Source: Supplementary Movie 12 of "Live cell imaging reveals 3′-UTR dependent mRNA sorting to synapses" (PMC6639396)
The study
The authors film reporter mRNAs in living cultured rat hippocampal neurons to test what the 3′-UTR of Rgs4 mRNA, neuronal activity and the RNA-binding protein Stau2 contribute to mRNA behaviour in dendrites.

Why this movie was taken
Stau2 was already known to bind Rgs4 mRNA, so both were imaged together. A dendrite of a neuron 15 days in vitro is shown, transfected with a reporter mRNA (LacZ, MS2 stem-loops, Rgs4 3′-UTR), the MS2 coat protein tdMCP-GFP that labels this mRNA, and TagRFPt-Stau2. Three stacked panels: top and middle are single channels with dark signal on a light background, apparently reporter mRNA (green arrowhead) and Stau2 (magenta arrowhead), judged from arrowhead colours; bottom is the overlay, mRNA green and Stau2 magenta. Arrowheads were added by the authors. Spinning disk microscopy, about 0.2 s per frame, 80 ms delay between channels; the printed clock runs from 0 to 29.196 s. Playback 2x real time. Scale bar 10 µm. The side of the cell body is not labelled.

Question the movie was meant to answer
How do the reporter mRNA and Stau2 signals in the dendrite behave over time, and how do they relate to each other?

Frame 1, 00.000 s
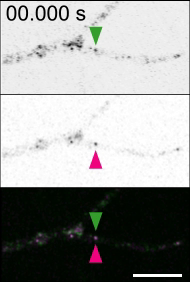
This neuron sends messenger RNA out into its dendrites so that proteins can be made near synapses. Such mRNAs generally travel packaged with RNA-binding proteins as granules, which kinesin and dynein can haul along microtubules in either direction, with pauses and anchoring between runs. Stau2, a double-stranded-RNA-binding protein, is already known to bind Rgs4 mRNA. Here the MS2 loops let tdMCP-GFP mark a reporter carrying the Rgs4 3′-UTR while TagRFPt marks Stau2, so the movie can test whether the two stay together as a particle rests or moves; shared movement would be stronger evidence of one complex than overlap in a single image.

At the start, the dendrite holds reporter mRNA as discrete puncta, densest at the branch point and in a second cluster along the thicker stretch, probably partly because more cytoplasm lies there. Stau2 is also punctate over a fainter, diffuse pool. The marked particle sits just beyond the branch point, in one thin branch, and carries both signals; another double-labelled spot lies farther along that branch. Several mRNA puncta between them have little distinct Stau2, so association looks uneven, although weak Stau2 could go undetected. Whether the marked particle is anchored, paused or moving cannot yet be told.

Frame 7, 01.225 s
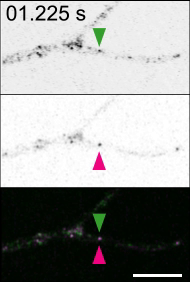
The marked particle is moving, and the reporter mRNA and Stau2 travel together. Over 1.2 s both signals advance about 0.8 µm along the thin branch, away from the branch point, in small steps that all go the same way and with no clear pause. This joint displacement makes chance overlap less likely and supports one granule containing both RNA and protein. The 80 ms channel delay would offset them by only about 0.05 µm at this speed.

The average, roughly 0.6 to 0.7 µm/s, fits microtubule motor transport known from other work, although so short a track cannot fully exclude diffusion. Dendritic microtubules have mixed polarity, so direction alone does not identify kinesin or dynein. If the thicker stretch leads to the soma, as is probable, the granule is heading outward.

The prominent double-labelled spots at the branch point and farther out along the branch hardly shift, which rules out drift of the whole dendrite and suggests that those particles are anchored or paused.

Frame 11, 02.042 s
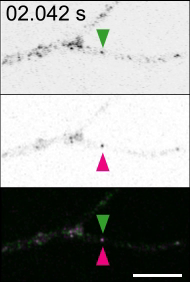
The granule continues outward along the same branch, with reporter mRNA and Stau2 still moving as one unit. Both signals gain about another 0.5 µm in 0.8 s, roughly 0.6 µm/s, for a total of about 1.3 µm since the start. No backward step or separation of the two signals appears, so the RNA–protein association holds while the particle is moving. Continued movement in one direction at a similar mean speed weakens the diffusion explanation and favours a motor, probably on microtubules.

The particle seems to advance more slowly in the first half than in the second, but each step is close to the limit of what can be localised, so a real change of motor activity is uncertain. The mRNA signal also varies in strength without a lasting loss, giving no sign of RNA release.

The double-labelled spots at the branch point and farther along the branch remain in place, so transport is still selective: neighbouring granules are probably anchored or not engaged by active motors.

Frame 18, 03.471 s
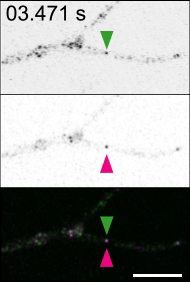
The granule keeps running outward as one RNA–protein unit. Reporter mRNA and Stau2 advance together by about another 0.9 µm in 1.4 s, again roughly 0.6 µm/s, for a total near 2.2 µm. They move in small forward steps with no visible pause or reversal. Distance has grown almost in proportion to time, whereas diffusion would be expected to wander back and forth, so processive motor transport, probably along microtubules, is now much the better explanation. The even pace also gives no support to the change of speed suggested earlier, which was probably localisation noise.

Stau2 remains a compact, steady spot. The mRNA signal weakens briefly and then returns at the same place, as expected from noise or focus rather than RNA release and rebinding.

The double-labelled spots at the branch point and farther out still make no net run. The granule is now approaching the mRNA puncta with little distinct Stau2, but has not yet reached them.

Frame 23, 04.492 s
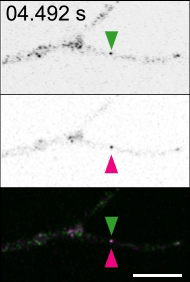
The granule is still being carried outward as one RNA–protein unit and has probably sped up. Reporter mRNA and Stau2 together gain about 0.9 µm in 1.0 s, against roughly 0.6 µm/s before, for a total near 3.1 µm. Every step is forward, the last probably the longest, so the gain partly rests on a single step near the localisation limit. If real, a modest speed-up could reflect lower drag, a clearer stretch of microtubule or a change in the engaged motors. Both speeds lie within the range known for kinesin and dynein, so they do not identify the motor.

Stau2 remains compact and strong, whereas the mRNA signal fades twice and ends strong again, so the RNA evidently stays aboard.

The double-labelled spots at the branch point and farther out hold their positions. The granule is now just short of the mRNA puncta with little distinct Stau2, so whether it passes or stops there is still open.

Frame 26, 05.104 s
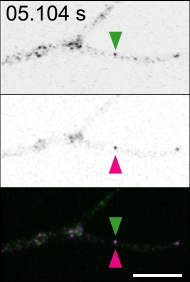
The granule has switched to a faster run and is still carried outward as one RNA–protein unit. Reporter mRNA and Stau2 together gain about 0.8 µm in 0.6 s, close to 1.3 µm/s and roughly twice the early pace, for a total near 3.9 µm. All three steps are forward, and the last is probably the longest. Because the gain no longer rests on one step, the speed-up suspected earlier is now more convincing. A change in the engaged motors, less opposing pull or an easier stretch of microtubule could each explain it. About 1.3 µm/s still lies within the range reported for both kinesin and dynein.

The granule is just reaching the near edge of the mRNA puncta with little distinct Stau2 and shows no slowing there. Its mRNA signal is somewhat weaker now but remains with Stau2, within the earlier fluctuations. The double-labelled spots at the branch point and farther out stay in place, so movement of the whole dendrite cannot explain the acceleration. Not every other particle rests, however: one of the faint mRNA puncta ahead is creeping outward too, by about 0.4 µm in this interval, without distinct Stau2.

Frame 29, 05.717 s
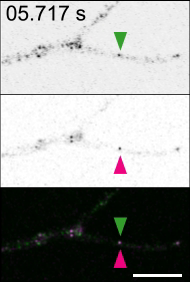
The fast run continues: the motor keeps carrying reporter mRNA and Stau2 outward as one granule. Both signals gain about 0.8 to 0.9 µm in 0.6 s, close to 1.4 µm/s, with three forward steps of similar size and no pause, for a total near 4.7 µm. The higher pace has now lasted about 1.2 s, so a brief burst or a localisation error is an unlikely explanation for it, although the cause is still unseen.

The mRNA signal weakens early in this interval and then recovers on the Stau2 spot, again without sign of RNA release. Its slight lag behind Stau2 now, about 0.1 µm, is what the channel delay would produce at this speed if mRNA was imaged first.

The granule moves in among the mRNA puncta with little distinct Stau2 without slowing or visibly merging, so they do not yet act as a barrier or docking site. Two Stau2 spots at the branch point look sharper but stay put, possibly through focus.

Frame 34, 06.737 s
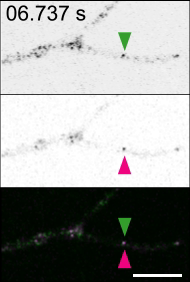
The fast run ends and the granule drops back to about its original pace, still moving outward as one RNA–protein unit. Reporter mRNA and Stau2 gain about 0.9 µm in 1.0 s, for a total near 5.7 µm. Roughly half of that comes in the first 0.2 s, and the remaining small forward steps average only about 0.5 to 0.6 µm/s, with no clear pause or reversal. The fast phase therefore lasted about 1.4 s.

Slowing without stopping suggests that the cargo stays on its track while the engaged motors, an opposing pull or local drag change. Crowding among the mRNA puncta with little distinct Stau2 could contribute, but the granule neither docks nor visibly merges there.

The mRNA signal stays on the Stau2 spot despite frame-to-frame flicker, so RNA still appears to be aboard. Averaged over the interval it trails Stau2 by just under 0.1 µm, close to what the 80 ms channel delay gives at this mean speed; the rest is within localisation error, and there is no sign of the RNA coming loose. The other double-labelled spots make no run.

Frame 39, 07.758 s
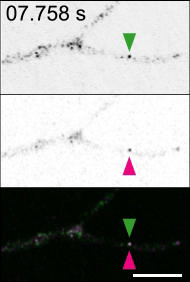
The motor has picked the pace up again: the granule moves outward at about 1.2 µm/s, with reporter mRNA and Stau2 still together. Both gain about 1.2 µm in 1.0 s, for a total near 6.9 µm, in forward steps with no pause or reversal. The slower stretch just before was therefore a brief dip, or partly localisation noise, rather than a lasting return to the original pace. A passing obstacle or short-lived opposing pull could explain it, while the cargo evidently kept its grip on the track.

The mRNA signal ends strong and nearly centred on Stau2. Over the whole interval it trails Stau2 by about 0.1 µm, as the 80 ms channel delay would produce at this speed, so the two components still move as one. A faint mRNA punctum with little Stau2 now lies behind the granule; it is more likely a resident particle that has been passed than shed RNA, because faint puncta already lay there before the granule came and the granule's own mRNA signal has not dropped. The double-labelled spots at the branch point and farther out still make no run.

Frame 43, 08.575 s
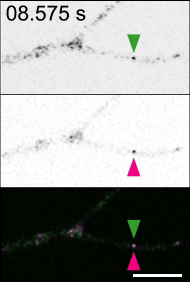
The motor now carries the granule at a steady cruise: reporter mRNA and Stau2 advance together by about 0.9 µm in 0.8 s, roughly 1.1 µm/s, for a total near 7.7 µm. The four forward steps are nearly equal, with no pause or reversal. This pace has now held for about 1.8 s, well above the initial 0.6 to 0.7 µm/s, so the motors seem to have settled into a faster mode. The sustained run suggests that the cargo stays firmly coupled to its track, probably with little opposing pull.

The granule's mRNA signal weakens midway, then returns on the Stau2 spot. Stau2 looks stronger than at the start of this interval, but better focus could explain that as well as added protein. The passed mRNA punctum is no longer distinct, so it says little about shedding. The double-labelled spot ahead, still almost 9 µm away, and those at the branch point stay in place.

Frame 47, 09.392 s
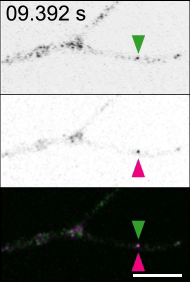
The motor keeps the granule at its cruising pace and still carries reporter mRNA and Stau2 outward together. Both signals gain about 0.8 to 0.9 µm in 0.8 s, roughly 1.1 µm/s, for a total near 8.6 µm. All steps are forward; one looks shorter, but by no more than the localisation error, so it is not evidence of a pause. The fast mode has now lasted about 2.6 s, which makes a lasting change in motor engagement or track conditions more plausible than a transient burst.

The mRNA signal ends weaker and slightly behind Stau2. Channel delay explains about half of that small lag and localisation error probably the rest, so it does not show the RNA coming loose. Stau2 also looks a little weaker, which favours focus over added protein for its earlier brightening.

The double-labelled spots at the branch point and the one about 8 µm ahead make no run, despite flickering signals.

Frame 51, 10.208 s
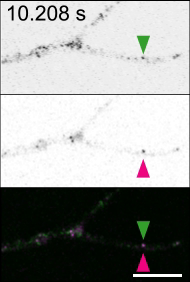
The motor keeps the granule in its fast mode, and reporter mRNA and Stau2 still travel outward as one unit. Both gain about 1.1 µm in 0.8 s, roughly 1.3 µm/s, for a total near 9.7 µm. All steps are forward and no pause appears; the slight rise over the last pace is within measurement error. The fast mode has now lasted about 3.4 s, so the granule evidently remains firmly engaged with its track.

The mRNA trails Stau2 by about 0.1 µm on average, the offset that the 80 ms channel delay predicts for a particle moving this fast, and only for one moment appears slightly ahead, which is within localisation noise. A loosening RNA would be expected to fall steadily farther behind, and this one does not. Stau2 dims while the mRNA is strong, then partly recovers, which looks like noise or focus rather than exchange of components.

The double-labelled spot, now about 7 µm ahead, makes no run. Two Stau2 spots at the branch point sharpen again in place, so those particles probably remain anchored or paused.

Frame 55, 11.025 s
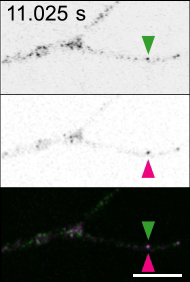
The motor holds the granule in its fast mode, and reporter mRNA and Stau2 continue outward as one unit. Both signals gain about 1.0 µm in 0.8 s, roughly 1.2 to 1.3 µm/s, for a total near 10.6 µm. The four forward steps are almost equal, with no pause or reversal, so the fast mode has now lasted about 4.3 s. Such evenness suggests steady pulling with little effective opposition, although it cannot show which motor is engaged or whether the granule has changed microtubules.

Stau2 stays compact and strong. The mRNA signal is weaker early, then recovers on the Stau2 spot, so the complex still shows no loss of RNA. The faint mRNA puncta already passed remain behind without following, as expected of resident particles rather than a trail of shed RNA.

The double-labelled spot, now about 6 µm ahead, makes no run. A third Stau2 spot at the branch point becomes clearer where it was already faint, so focus or noise explains it better than arrival.

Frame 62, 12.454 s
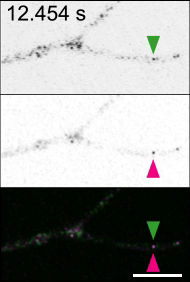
The granule has run outward for about another second and then halted, its first visible pause, with reporter mRNA and Stau2 stopping together. Both signals gain about 1.1 µm by 12.05 s, close to 1.1 µm/s, and then make no net advance over the last 0.4 s, for a total near 11.7 µm. Two successive intervals without progress exceed the expected localisation error after so many forward steps, but the stop is too brief to tell a short pause from anchoring. Motor detachment, opposing motors, an obstacle or the end of a microtubule could each cause it. Because the granule neither slips back nor wanders, it is probably still held to its track or to nearby structures.

The mRNA signal weakens during the run and returns on the Stau2 spot as the granule halts, so stopping brings no visible RNA release. The double-labelled spot about 5 µm ahead is still in place, so the granule has not halted by reaching it.

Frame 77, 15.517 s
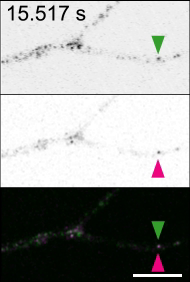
The halt was only a short pause: the granule resumes moving outward, but its transport is now slow and uneven. Reporter mRNA and Stau2 gain about 1.0 µm together in 3.1 s, roughly a third of a µm/s against 1.1 to 1.3 µm/s before, for a total near 12.7 µm. They move about 0.3 µm by 13.07 s, creep only about 0.2 µm over the next 1.4 s, possibly with a further brief stop, then regain about 0.4 to 0.5 µm/s. Without a clear backward step, lasting detachment or firm anchoring is unlikely; weaker motor engagement, opposing motors or local obstacles could cause the slowing.

The two signals stay together through this stop-and-go phase. Stau2 looks somewhat weaker than at the halt, but focus or bleaching could explain that without protein loss. The double-labelled spot, now about 4 µm ahead, remains in place.

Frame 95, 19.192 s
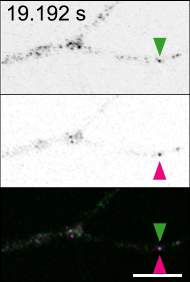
The granule's outward run has given way to slow, local movement, including its first visible step back, while reporter mRNA and Stau2 stay together. They creep about 0.5 µm outward by 17.97 s, around 0.2 µm/s, then slip back roughly 0.3 µm by 19.19 s. The granule also shifts about 0.4 µm sideways within the branch. Because the double-labelled spot ahead, still nearly 4 µm away, holds its position, this is not drift of the dendrite.

The loss of steady progress suggests that directed hauling has largely stopped. The granule could be loosely tethered, diffusing in a confined space, pulled by opposing motors or switching between microtubules; one short reversal cannot separate these. In neurons, such pauses may help place mRNA for local use, but no docking site or translation is visible here.

The mRNA signal weakens around 17 s, then both signals end strong and compact. Focus could explain the change, and nothing indicates RNA release during the reversal.

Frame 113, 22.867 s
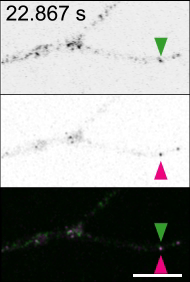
The marked granule is now almost stationary, with reporter mRNA and Stau2 still together, while a different mRNA particle in the same branch starts a fast run the other way. Over 3.7 s the marked granule shifts only about 0.2 µm outward, less than 0.1 µm/s against 1.1 to 1.3 µm/s during its fast run, leaving it about 13 µm from its start. No single step exceeds localisation error, so the creep could be residual motor pulling or slow diffusion. A loose tether or a motor-bound but stalled granule is plausible. The double-labelled spot still lies about 3.5 µm ahead, so the granule has not stopped by joining it.

About 8 µm behind it, a faint mRNA punctum leaves the resting group at about 21.6 s and runs roughly 2.4 µm toward the branch point by 22.87 s, near 2 µm/s. This is faster than the marked granule and again too directed for diffusion. No Stau2 can be seen travelling with it, although Stau2 in the marked granule's proportion should have shown. The reporter mRNA therefore seems able to move without much labelled Stau2, and motors work in both directions along this branch.

The marked granule's mRNA signal weakens from about 21.6 s and looks slightly elongated, because a separate mRNA punctum rests just behind it. No mRNA leaves the granule, and the complex shows no clear sign of disassembly.

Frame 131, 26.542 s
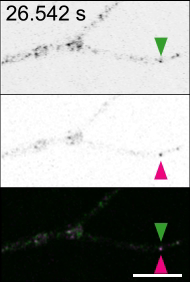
The marked granule is now stationary, with reporter mRNA and Stau2 still held together about 13 µm from where they started. Over 3.7 s neither signal makes a net shift beyond the localisation error, forward, back or sideways, so the slow outward creep of the previous interval has not continued and there is no sign of residual motor pulling. A freely diffusing particle would probably have wandered visibly in this time, so tethering or confinement has become more plausible, although very slow diffusion or a motor-bound but stalled granule would look the same.

The other mRNA particle, still without visible Stau2, meanwhile continues toward the branch point for another 2.5 µm or so until about 24 s, completing a run of about 5 µm, and then can no longer be told apart from puncta resting there. Motors and usable track are thus still active in this branch, so the marked granule's rest reflects its own state or its immediate surroundings rather than a general stop of transport.

The granule's mRNA signal is weak around 25.3 s and partly recovers on the compact Stau2 spot, so prolonged rest brings no visible disassembly. The spot ahead flickers but stays about 3.5 µm away. One double-labelled spot at the branch point weakens in both signals without moving, which fits a change of focus better than Stau2 leaving its mRNA.

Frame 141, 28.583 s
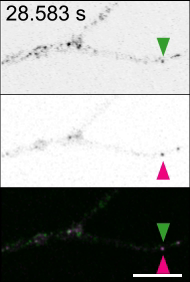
The marked granule makes a short outward advance after its rest, so it was not firmly anchored, and a second double-labelled particle now sets off from the branch point. Reporter mRNA and Stau2 of the marked granule stay in place until about 27.15 s, then move together by roughly 0.4 µm over the next second. A slight step back by 28.58 s is within localisation error, leaving a net gain of about 0.35 µm and a total near 13.8 µm. Several small steps in one direction suggest a brief re-engagement of a motor, which favours a stalled or loosely held granule over rigid tethering. Diffusion within a confined space, or slack in a tether, could still produce so short a move.

One of the Stau2 spots that had rested at the branch point leaves its place at about 27.0 s and moves about 1.5 µm along the thick stretch by 28.4 s, about 1 µm/s, in the opposite direction to the marked granule. A weaker mRNA signal travels with it, and both signals drop where it had been. This is probably a second case of joint transport, and it shows that a granule resting for most of the movie was paused rather than permanently anchored. By 28.58 s it can no longer be followed, perhaps through focus.

The marked granule's mRNA weakens only at the end, without visible release. The double-labelled spot, now about 3.2 µm ahead, stays in place.

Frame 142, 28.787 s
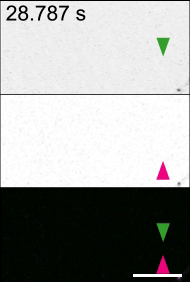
This frame shows no interpretable change in the granule. Within 0.2 s the whole dendrite, including the branch point, the resting particles and the marked granule, leaves view in both channels, so this is most simply a jump of the stage or of the image alignment. Transport at about 1 µm/s would move a granule only about 0.2 µm in that time, and RNA release or Stau2 loss would not remove every structure together. Bleaching or defocus also fits poorly, because one compact spot carrying both mRNA and Stau2, with a faint process beside it, is still sharp at the edge of the field. That spot cannot be safely identified and should not be read as the marked granule having run there.

The arrowheads now point at empty background. The last reliable state is therefore the one at 28.583 s: RNA and Stau2 together, about 13.8 µm from the start, with no sustained run after the brief advance.

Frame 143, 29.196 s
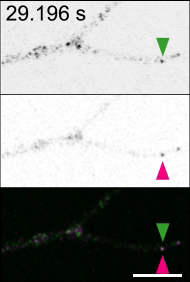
The granule is still held in the outer part of the branch, with reporter mRNA and Stau2 together as compact, overlapping spots. The dendrite is back with its branch point and most resting particles in their former arrangement, confirming that its disappearance was an imaging or alignment jump and not loss of RNA or protein. The double-labelled spot ahead is about 3.3 to 3.5 µm away, so the granule has made no new outward run since 28.583 s. Any slight slip back is within localisation error, leaving the total near 13.8 µm. The place at the branch point from which a second double-labelled particle had set off is still empty, so that particle has not returned.

The brief advance at about 27 to 28 s therefore did not restart sustained transport. A loose tether, confinement or a stalled motor all still fit.

Over the movie, mRNA and Stau2 share a fast outward run, a pause, slow movement and rest without visible separation. This strongly supports one transported RNA–protein granule, but does not show that Stau2 drives its movement, which motor acts, or whether the RNA is translated here. The faint mRNA particle that ran toward the branch point without visible Stau2 suggests that strong Stau2 labelling is not required for movement.

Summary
Neurons can supply dendrites with mRNA by packing it with RNA-binding proteins into granules that motors haul along microtubules. Here one granule carrying the Rgs4 3′-UTR reporter and Stau2 starts just beyond a branch point and runs along a thin branch, outward if the thicker stretch leads to the soma. It moves at about 0.6 to 0.7 µm/s until roughly 4 s, then mostly at 1.1 to 1.4 µm/s, with a brief dip near 6 s, until about 12 s. Such directed, sustained movement fits motor transport much better than diffusion. The granule pauses at about 12 s, creeps on unevenly, slips back slightly by 19 s and then almost rests, apart from a short advance at 27 to 28 s. It ends nearly 14 µm from its start, still carrying both signals. Tethering, confinement or stalled motors could all hold it there. Most other particles rest, with two clear exceptions: a faint mRNA particle without visible Stau2 runs about 5 µm toward the branch point from about 21.6 to 24 s, and one double-labelled spot leaves the branch point at about 27 s and moves about 1.5 µm along the thick stretch. The dendrite's disappearance at 28.787 s is an imaging jump.

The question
The movie answers clearly for this one granule: reporter mRNA and Stau2 move, pause, slip back and rest together. The frames at 0, 5.104 and 9.392 s show the shared run, and those at 19.192 and 29.196 s show both signals still together after it ended. Joint movement past other puncta makes chance overlap very unlikely. During the run the mRNA trails Stau2 by about 0.1 µm, an offset that grows with speed as the 80 ms channel delay predicts and is much smaller at rest. Brief mRNA dimming was followed by recovery on the Stau2 spot, so it gives no evidence of release.

For the dendrite as a whole the answer is partial. Some resting particles carry both signals, and one of them probably starts a second joint movement late on. Many mRNA puncta show little distinct Stau2, and one of those runs. So few tracks cannot show how common co-transport is, or whether Stau2 or the 3′-UTR drives it.

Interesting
First, the granule roughly doubles its speed near 4 to 5 s without losing either component. Motors may have been recruited, or opposing pull or drag relieved. The change is fairly certain, its cause unknown. Faster tracking with labelled kinesin and dynein, or acute inhibition of each, would test this.

Second, the granule passes several mRNA puncta but slows and settles about 3 to 4 µm short of a resting double-labelled granule, close to faint mRNA puncta that were already there. The site could be a synaptic docking place, a microtubule end or a chance stall. It is not a general stop, because another mRNA particle runs in the same branch while this one rests. The settling is clear, its meaning speculative. Labelling synapses and microtubules, and asking whether successive granules stop there, would separate these.

Third, movement and Stau2 content do not simply go together. The marked runner is Stau2-rich, other Stau2-rich granules rest, and the faint mRNA particle that runs toward the branch point at about 2 µm/s shows no Stau2, even though Stau2 in the marked granule's proportion should have been visible. Stau2 might mark one granule class, perhaps with its own destination, without being needed or enough for movement. Unlabelled endogenous Stau2 could still be aboard, so confidence is low. In other work, Stau2 knock-down lowered the number of mobile RNA granules and of anterograde runs in dendrites (PMC13335923), so a contribution is likely. Tracking all particles with calibrated intensities, then depleting Stau2 or mutating its binding sites, would test it.

